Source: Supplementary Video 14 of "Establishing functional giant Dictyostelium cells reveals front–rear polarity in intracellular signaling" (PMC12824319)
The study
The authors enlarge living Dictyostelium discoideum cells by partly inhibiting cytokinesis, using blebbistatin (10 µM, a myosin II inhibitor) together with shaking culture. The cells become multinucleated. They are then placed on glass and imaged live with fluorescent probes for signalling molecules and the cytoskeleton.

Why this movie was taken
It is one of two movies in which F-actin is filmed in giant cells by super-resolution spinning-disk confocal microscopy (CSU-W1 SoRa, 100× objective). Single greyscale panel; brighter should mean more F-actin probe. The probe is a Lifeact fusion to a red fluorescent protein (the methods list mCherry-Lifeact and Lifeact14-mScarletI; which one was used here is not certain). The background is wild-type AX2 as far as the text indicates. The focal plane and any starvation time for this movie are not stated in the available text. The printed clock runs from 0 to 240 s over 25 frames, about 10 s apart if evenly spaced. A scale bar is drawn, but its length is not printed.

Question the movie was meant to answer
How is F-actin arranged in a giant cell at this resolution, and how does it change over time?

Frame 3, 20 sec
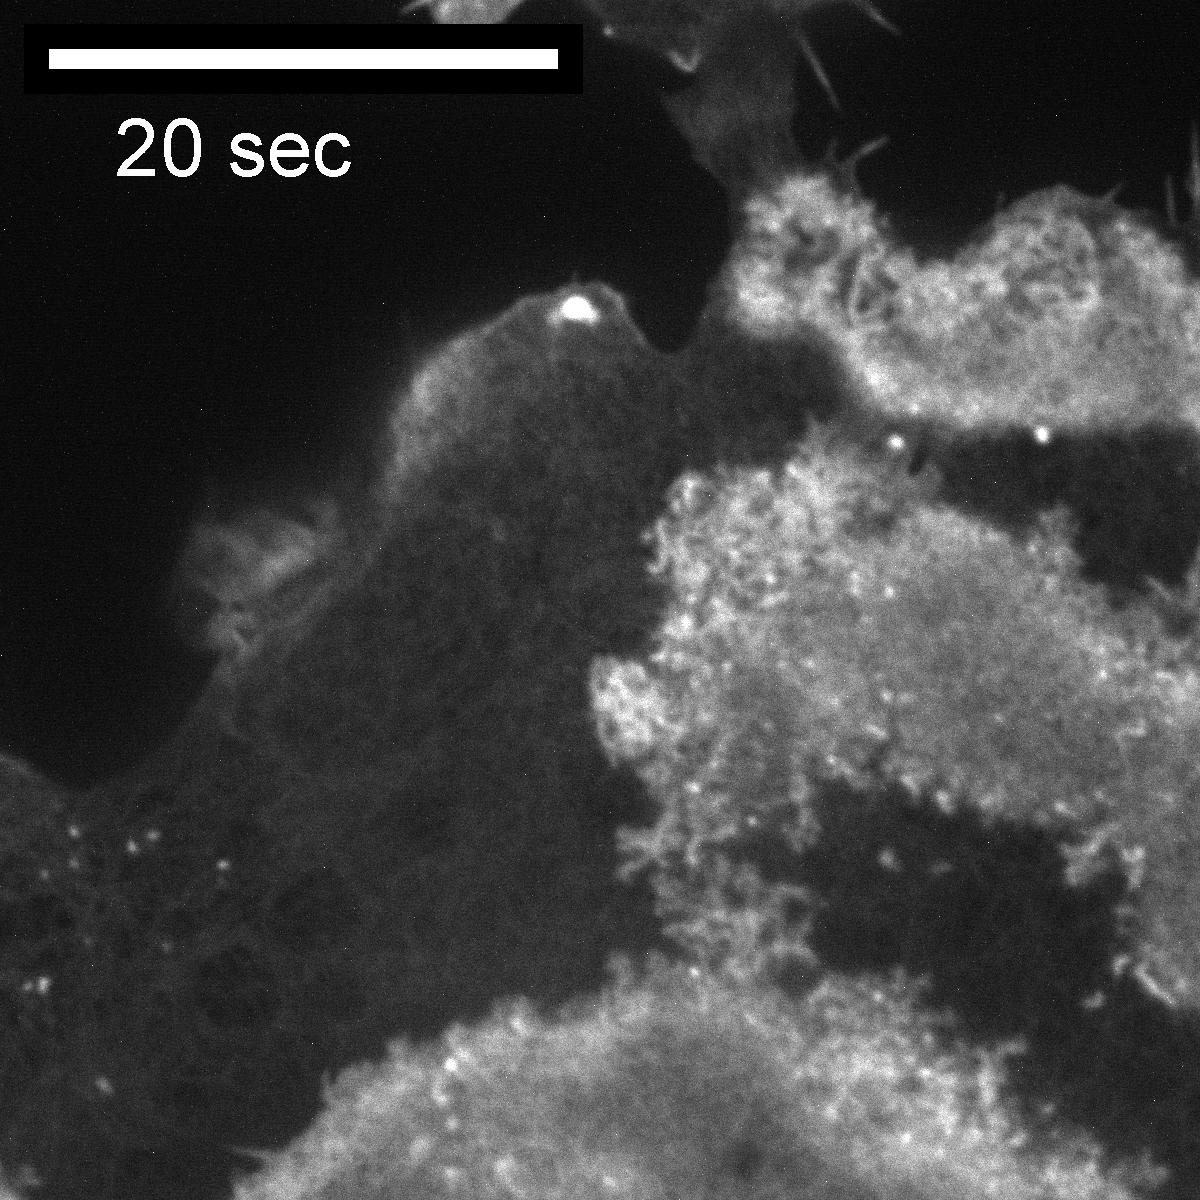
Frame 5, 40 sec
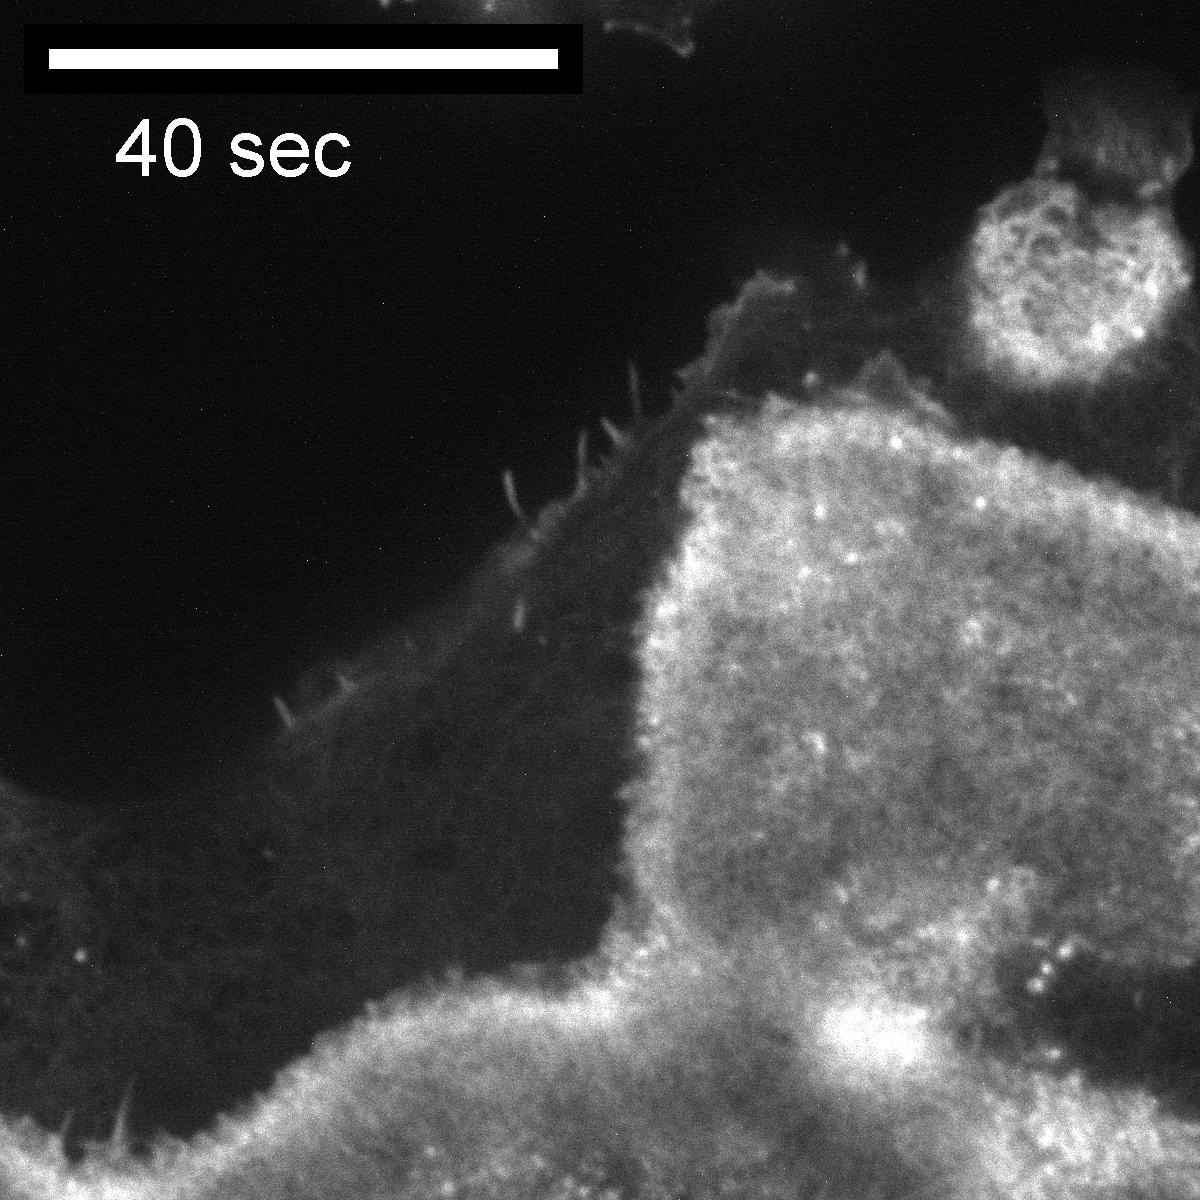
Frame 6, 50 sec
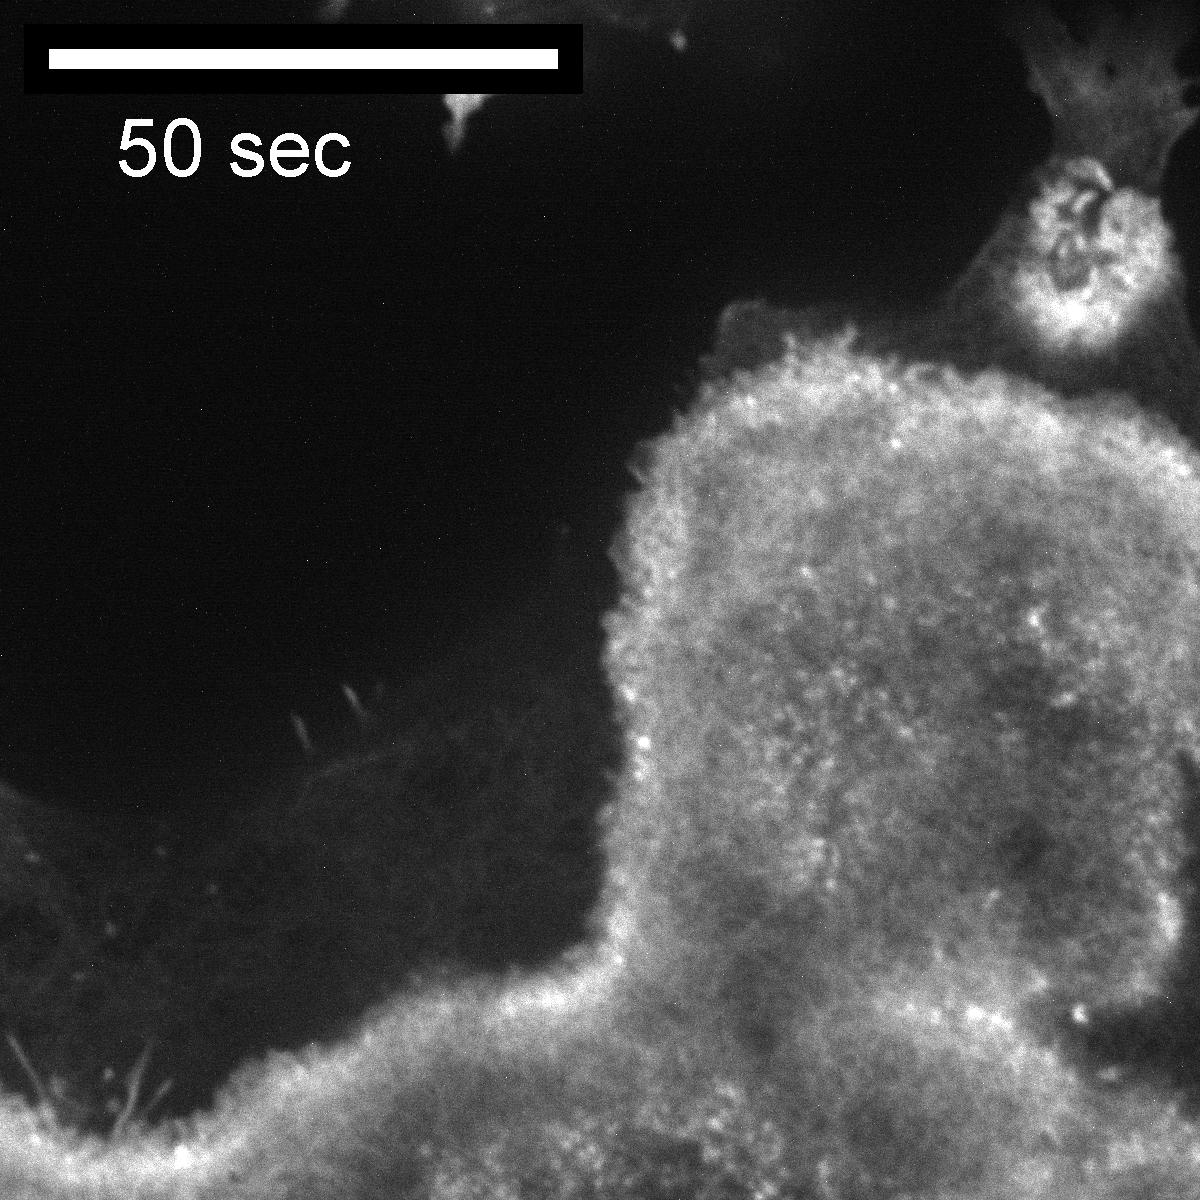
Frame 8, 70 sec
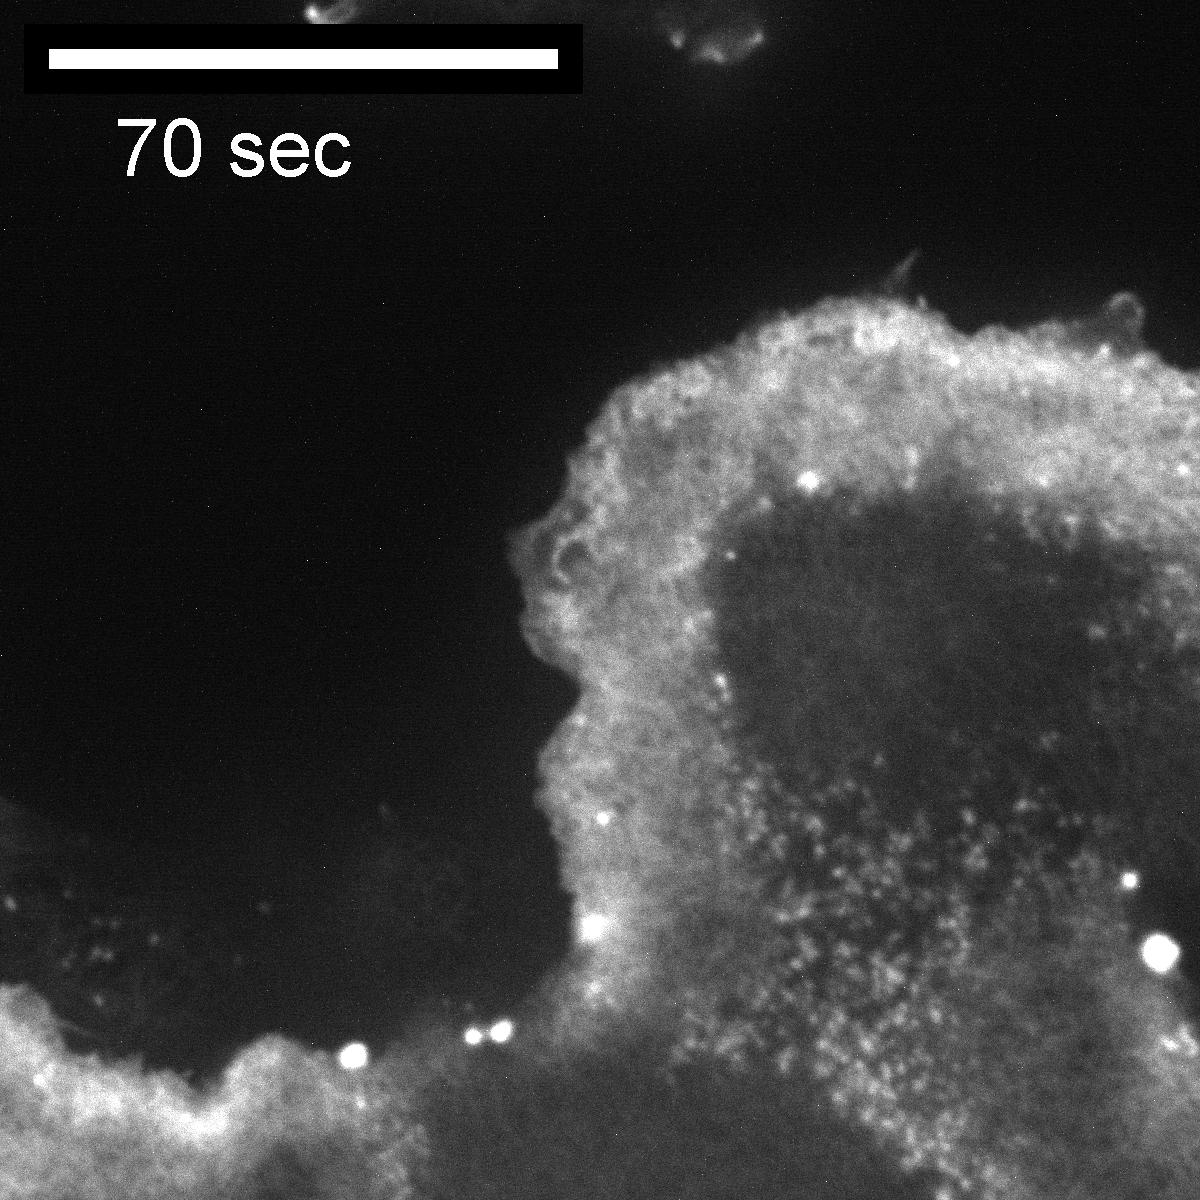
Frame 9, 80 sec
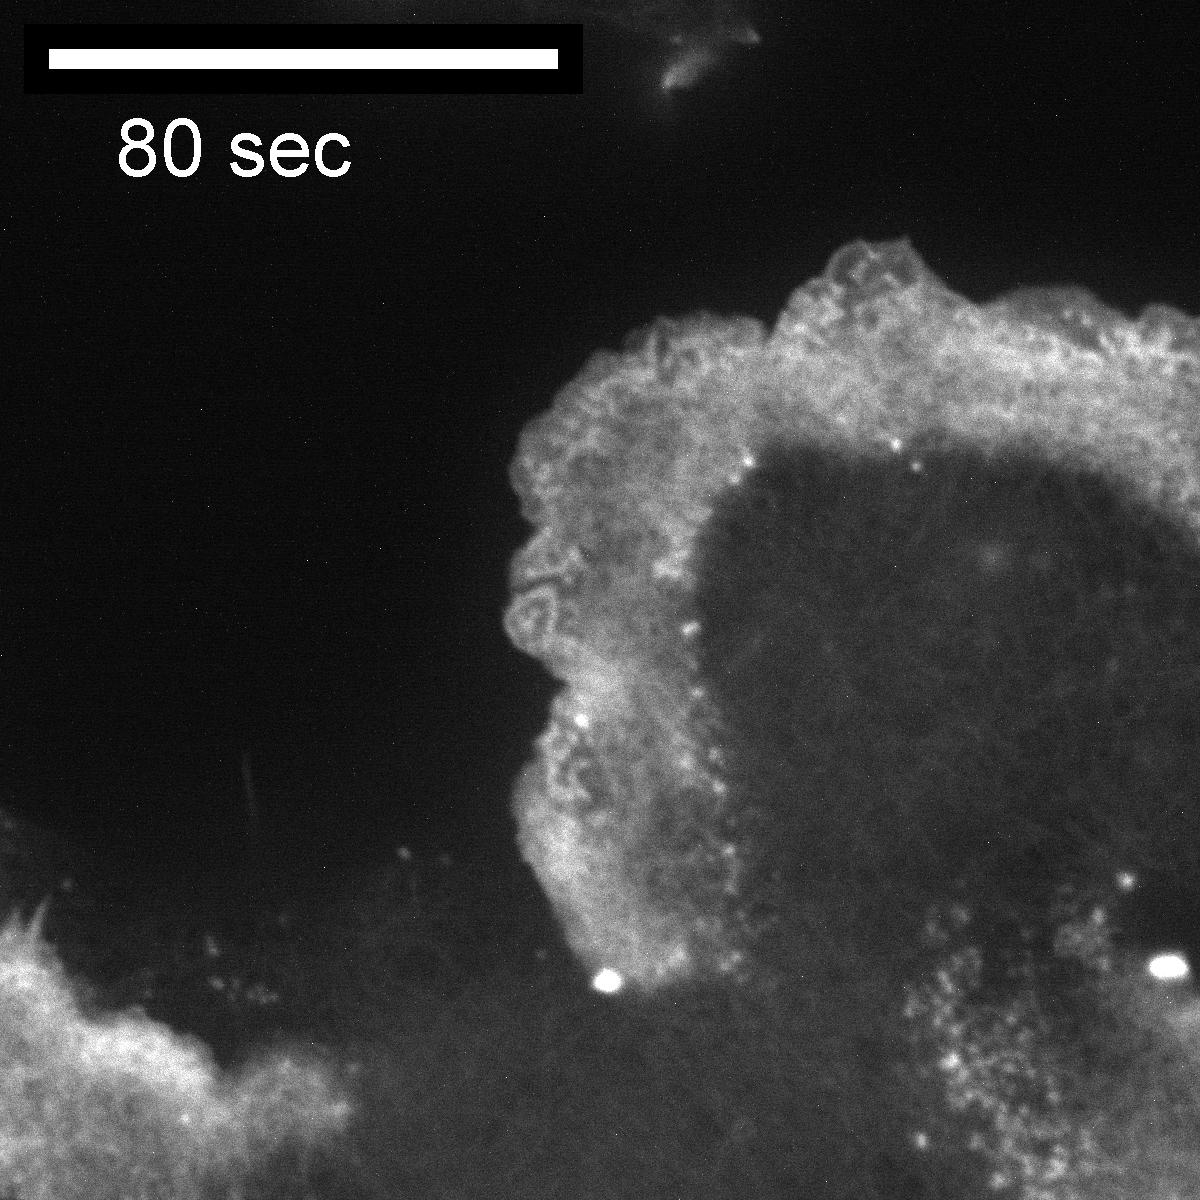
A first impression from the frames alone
In both rounds the travelling band breaks close to where two wave territories had merged. Seen: in round one the two domains join at the concave corner (20-40 s), and the band fails there at 70-80 s. In round two the disc and sheet merge, with the last gap closing at 190-200 s. A hole opens beside that closed gap at 210 s, and the band is split there by 240 s. Inference: a collision seam may keep a memory, such as earlier inhibitor build-up from both sides, weaker adhesion or a mismatch in network age, that makes it the later breaking point. The notes treat fusion and breakage as separate events. Alternative: seams meet the margin at notches, so concave geometry alone could cause both. Only two cases, and other breaks (the waist at 100-110 s and the upper right stretch at 100 s) are not clearly on seams.

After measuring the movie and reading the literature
Actin band breaks near, not on, old joins
In this one giant amoeba, merged actin waves later split a few micrometres from where they had joined in both rounds, but neither split is closer to the join than chance would readily give, and no single cause that we tested explains all the breaks.

The tests the seam idea most needs, many cells and signalling or adhesion markers across a join, cannot be run on this movie. The tests that could be run do not support it.

Large sheets of F-actin sweep along the underside of this giant Dictyostelium cell, meet, fuse and later come apart. The first reader saw that the break in each of two rounds lay near an earlier join. The joins and breaks are real: 2 of 2, in one cell.

Neither break is centred on its join. In round one about 8 µm of front is lost, 3-9 µm from the corner where the domains met, and mostly on one side: 16 of 43 contour points on the lower flank, 2 of 27 on the other. A stretch of that length placed anywhere along the front is as close in 15% of placements. The seam position is uncertain by about 4 µm. In round two the hole that begins the split opens inside the area the disc held before fusion, at a seam distance shared or beaten by 17-57% of lit pixels. Another hole lies at least 6 µm from any traced seam. Actin at seams went dark somewhat sooner in round one, which favours the seam idea, but lasted as long or longer in most of round two.

I looked for one better cause and did not find it. In round one the doomed front stalled at 40-50 s and then receded, while the rest advanced, and this marked the break better than corner distance or concavity. Yet 6 of 22 stalled points survived. The front at the waist was still advancing when that break came, and the upper-right result was mixed. Actin age also failed: pixels lit for 8-10 frames stayed bright while those lit for about 6 went dark. So stall describes one break, and what triggers the breaks is untested.

The paper prints the first 90 s in Supplementary Fig. 15a without comment on fusion or breakage; Fig. 7 shows a single wave. That such waves fuse and split (PMC2851664), and stop and break in giant cells (PMC6413885), is published; a review says waves in oversized cells keep a preferred size (PMC10332813). I found no paper on breaks at old joins.

Conclusion: breaks near joins are seen, at a closeness chance readily gives. Ordinary fragmentation is the likeliest account, and seam memory is unsupported but, with two events, not excluded.

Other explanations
1. Seam memory. For: 2 of 2 named breaks lie within about 10 µm of a join; earlier darkening at round-one seam pixels for 4 of 5 onset groups; round-one stall begins 20-30 s after the join. Against: 0 of 2 centred on the join; one-sided loss; round-one corner distance reached by 15% of placebo stretches and round-two distance by 17-57% of lit pixels; no early loss at the seam in 4 of 5 round-two groups; another hole far from traced seams. About 0.12.
2. Notch geometry alone. For: corner AUC 0.92. Against: concavity AUC 0.61-0.64 and loss on one flank; round two starts as an interior hole. About 0.12.
3. Front stall as the general cause of breaks. For: round one. Against: the waist and mixed upper-right result, and the interior hole. About 0.1.
4. Thinning or loss of contact ahead of the front. For: the strip ahead dims 56 to 38. Against: the strip ahead of the upper band dims more (49 to 28) and that front survives. About 0.05.
5. Focus, drift, bleaching or splice artefact: other parts of the band stay bright and changes are smooth. About 0.01.

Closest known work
PMC6413885 (opened by keyword), nearest: electro-fused giant Dictyostelium; waves annihilate on collision, can stop on their own, and Fig. 3A marks wave-breaking events, explained by excitable threshold and inhibitor. Same: local stopping and breaking in giant cells. Differs: does not link breaks to earlier joins in the passages read.
PMC2851664 (opened by keyword): Dictyostelium ventral actin waves can fuse or split into two. No test of split position against fusion lines in the passages read.
PMC10332813 (opened by keyword): review; waves in oversized cells keep a preferred size and may annihilate on collision.
PMC11079865 and PMC8479871 (abstract openings only): curvature pins and guides PIP3 waves; relevant to the notch rival.
Left as new: only the proposed link between a join and a later break, which the data here do not support. Nothing on it turned up in checks.

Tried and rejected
- Front stall as a general predictor: fails at the waist, mixed at the upper right; no row fully lost its lit band by 240 s in the round-two row scan, so it could not be tested there.
- Oldest actin goes first: rejected, older pixels (8-10 frames) stayed lit.
- Seam tracing by several start frames, distance or intensity growth, three thresholds; frame-3 starts fail in round one.
- Onset-matched dwell at the seam: mixed, shorter in 4 of 5 round-one groups, equal or longer in 4 of 5 round-two groups.
- Seam intensity after fusion: lower in round one (118 vs 132 at 40 s, 103 vs 107 at 60 s), level or higher in round two.
- Dimming ahead of the front: rejected.
- Replication in Videos 13 and 15: no suitable fused band.
- Cannot be run here: the same mapping in many cells, and PIP3, Ras or adhesion imaging across seams.

